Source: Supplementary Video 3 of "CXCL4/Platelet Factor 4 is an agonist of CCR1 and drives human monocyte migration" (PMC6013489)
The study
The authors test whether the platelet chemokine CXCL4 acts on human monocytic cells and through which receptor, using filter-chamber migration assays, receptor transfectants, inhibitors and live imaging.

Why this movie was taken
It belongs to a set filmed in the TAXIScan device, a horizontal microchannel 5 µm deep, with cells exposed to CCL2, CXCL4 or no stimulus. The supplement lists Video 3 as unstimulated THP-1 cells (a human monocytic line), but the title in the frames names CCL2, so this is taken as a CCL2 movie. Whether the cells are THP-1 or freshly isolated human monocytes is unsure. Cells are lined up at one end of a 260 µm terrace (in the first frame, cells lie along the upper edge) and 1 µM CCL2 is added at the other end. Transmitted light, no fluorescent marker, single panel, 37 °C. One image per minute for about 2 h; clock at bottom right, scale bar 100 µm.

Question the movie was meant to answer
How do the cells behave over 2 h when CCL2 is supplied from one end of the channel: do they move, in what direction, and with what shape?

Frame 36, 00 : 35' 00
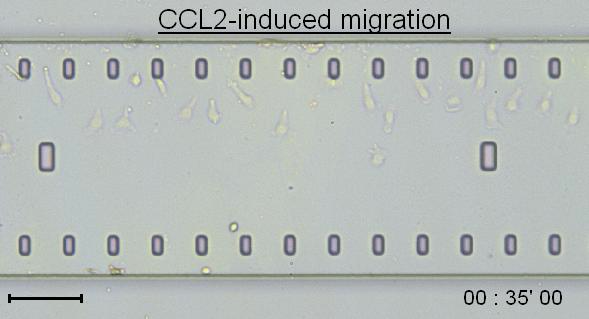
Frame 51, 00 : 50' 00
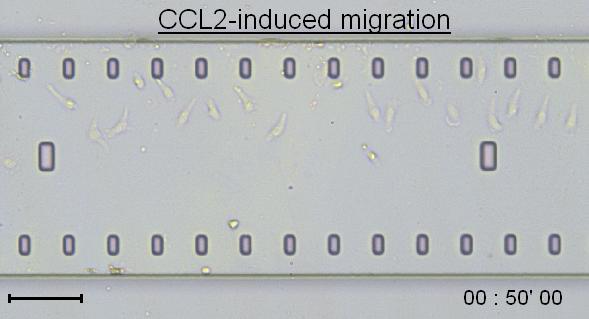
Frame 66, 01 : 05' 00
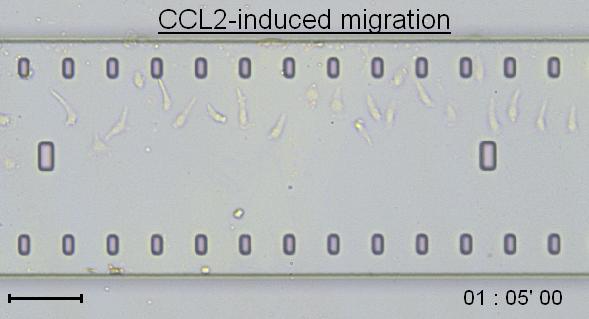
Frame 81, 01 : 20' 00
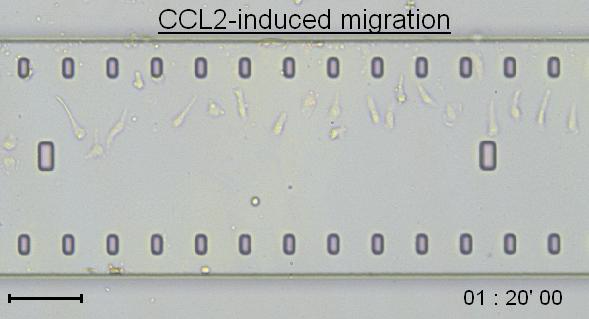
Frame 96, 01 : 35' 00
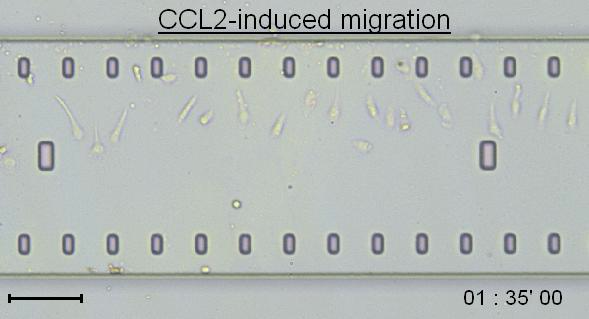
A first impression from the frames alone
Early and late monocytes halt in the same shallow band, so stopping may depend on depth rather than time since entry. Seen: the first wave has nearly stopped by 50 min in a loose, one-cell-deep row well short of mid-terrace. Cells that enter near mid-row after about 50 min crawl inward, then settle in or just behind the same band by 106-119 min. Only a few isolated cells go deeper. Inference: CCR2 desensitisation alone predicts that stopping follows exposure time, so later entrants should stop later, not necessarily at one depth. A shared band points instead to a position-dependent limit, such as a CCL2 level that saturates the receptor, a local loss of gradient, chemokine uptake by the cells, or tails tethered near the pillars. The notes mostly treated the stall as time-dependent. Caveat: few late entrants, one field.

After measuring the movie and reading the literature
Stalled monocytes share no fixed stopping depth
In one movie of monocytes crawling toward CCL2, 16 tracked early cells stalled at scattered depths of about 70-165 um, and of three tracked late arrivals one stopped in the row, one was still creeping in it and one crossed it, so a common stopping depth is not supported.

Do monocytes climbing a CCL2 gradient stop because of where they are? The decisive tests (a second late cohort, other CCL2 doses, a gradient tracer) do not exist in this paper, and the file set gave no second monocyte-CCL2 field. What follows rests on one movie: 16 first-wave cells, one wanderer and three late entrants, tracked after aligning frames on the pillars.

The stall is real. First-wave forward speed falls from about 1 um/min at 20-30 min to near zero after an hour, at a median depth of about 105 um. But the row is loose: these 16 cells park anywhere from about 70 to 165 um.

The three late cells do not share a stopping place. K halts near 96 um. J pauses, then reaches 98 um still advancing. Q crosses the row to 146 um, also still moving. Thus 1 of 3 stops in the row, and 1 of 3 meets the finder's own refutation test. An early cell, N, went beyond the row, returned to its depth and left again. There is no wall at that depth.

Is it time instead? Partly. Over 349 steps from 19 cells, speed falls with time since entry, and depth adds no detectable effect once time is included. In their first ten minutes late cells move about as first-wave cells did at that age, when older neighbours stand still. Against this, the model explains only 28% of the variance, early entry times are approximate, and depth alone correlates with speed too. J slows and then resumes, and Q advances 79 um in 40 min, outside the first-wave range of 8-58 um. Only K of the three fits well. Leaving out single cells was not tested. I hold the time reading at about 55%; simple differences between cells remain a serious rival.

No cause was tested. Receptor adaptation is possible, though K, apparently held at the pillars for over 30 min, still advanced, and published work finds CCR2 recycling without desensitisation. Tail tethering fits the long tails and the backward slide of two cells, A and H, but round cell G also stalls. Consumption of CCL2 by leaders cannot be excluded.

Monocytes on CXCL4 spread from about 72 to 228 um with no row.

The source paper already reports shorter, slower monocyte tracks on CCL2, and its Fig 8A shows most tracks ending short. It tracked 60 min only, so it is silent on late entrants. Verdict: shallow stalling is confirmed and largely in the paper; a shared, depth-set stop is not supported.

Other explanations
1. Fixed depth or CCL2 level that stops cells (finder's reading), about 10%. For: K and J end at 96-98 um in the row; raw depth-speed correlation. Against: depths of 70-165 um in 16 cells, Q (1 of 3 late) and N cross the row, no depth effect once time is included.
2. Tail tethering or adhesion as the mechanism, about 30%. For: long tails; bodies of A and H (2 of 16) move back late (A 123 to 71 um, H 108 to 77 um); tailless N stays mobile. Against: round cell G also stalls; tail length and anchor points not measured; no treatment.
3. Receptor adaptation from first CCL2 exposure, about 20%. For: slowing with age. Against: K appears to sit under a pillar row from about frame 16 to 50, then advances about 36-40 um; identity under the pillar is by eye. PMC3355119 finds CCR2 internalises and recycles without loss of responsiveness.
4. CCL2 consumed by leaders, or local gradient loss, about 15%. For: PMC3355119 shows CCR2 scavenging CCL2 and suggests weaker gradients for followers. Against: late cells and N still advance past the row. No tracer, so a contribution is not excluded.
5. Cell heterogeneity or chance overlap, about 25%: with three late cells and a row spanning 74-164 um, two inside it is weak evidence; Q and J differ strongly.
6. Artefact (drift, splicing): rejected.

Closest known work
Nearest opened: PMC6013489 (source), which reports short, slow, directed monocyte tracks on CCL2, pooled over 60 min. Left as new: only the speed-by-age and speed-by-depth comparison, and three late cells in one field.
PMC3355119 (opened): human monocytes migrating to CCL2-mCherry from a micropipette; CCR2 internalises and recycles without desensitisation and consumes CCL2, which may weaken the gradient for later cells. Same cell and ligand; different device; no stall or shared depth in the passages read.
PMC9395945 (opened): dendritic cells need a stable spatial CCL19 gradient for persistent migration; different cell and ligand.
PMC9630475 (abstract opening only): H. pylori-infected neutrophils show a progressive chemotaxis and uropod-retraction defect in EZ-TAXIScan; similar device, different cell and cause.
PMC8033042 (abstract opening only): dendritic and T cells in a CCL19 gradient under agarose.
No paper found, in six searches, reporting a shared stopping depth.

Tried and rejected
Texture segmentation and a depth-time kymograph failed near pillars and showed mainly fast cells; replaced by colour-signal tracking. Automatic detection in the CXCL4 movie also hits pillar edges, so its printed medians and IQRs are not used, only marks checked on the picture. Drift, splicing and movie-wide gradient loss were considered and rejected. The first regression crashed on a type error and was rerun. Not done: leave-one-cell-out, tail length and anchor points, tracking of the left-edge late cell, tracking in other movies.

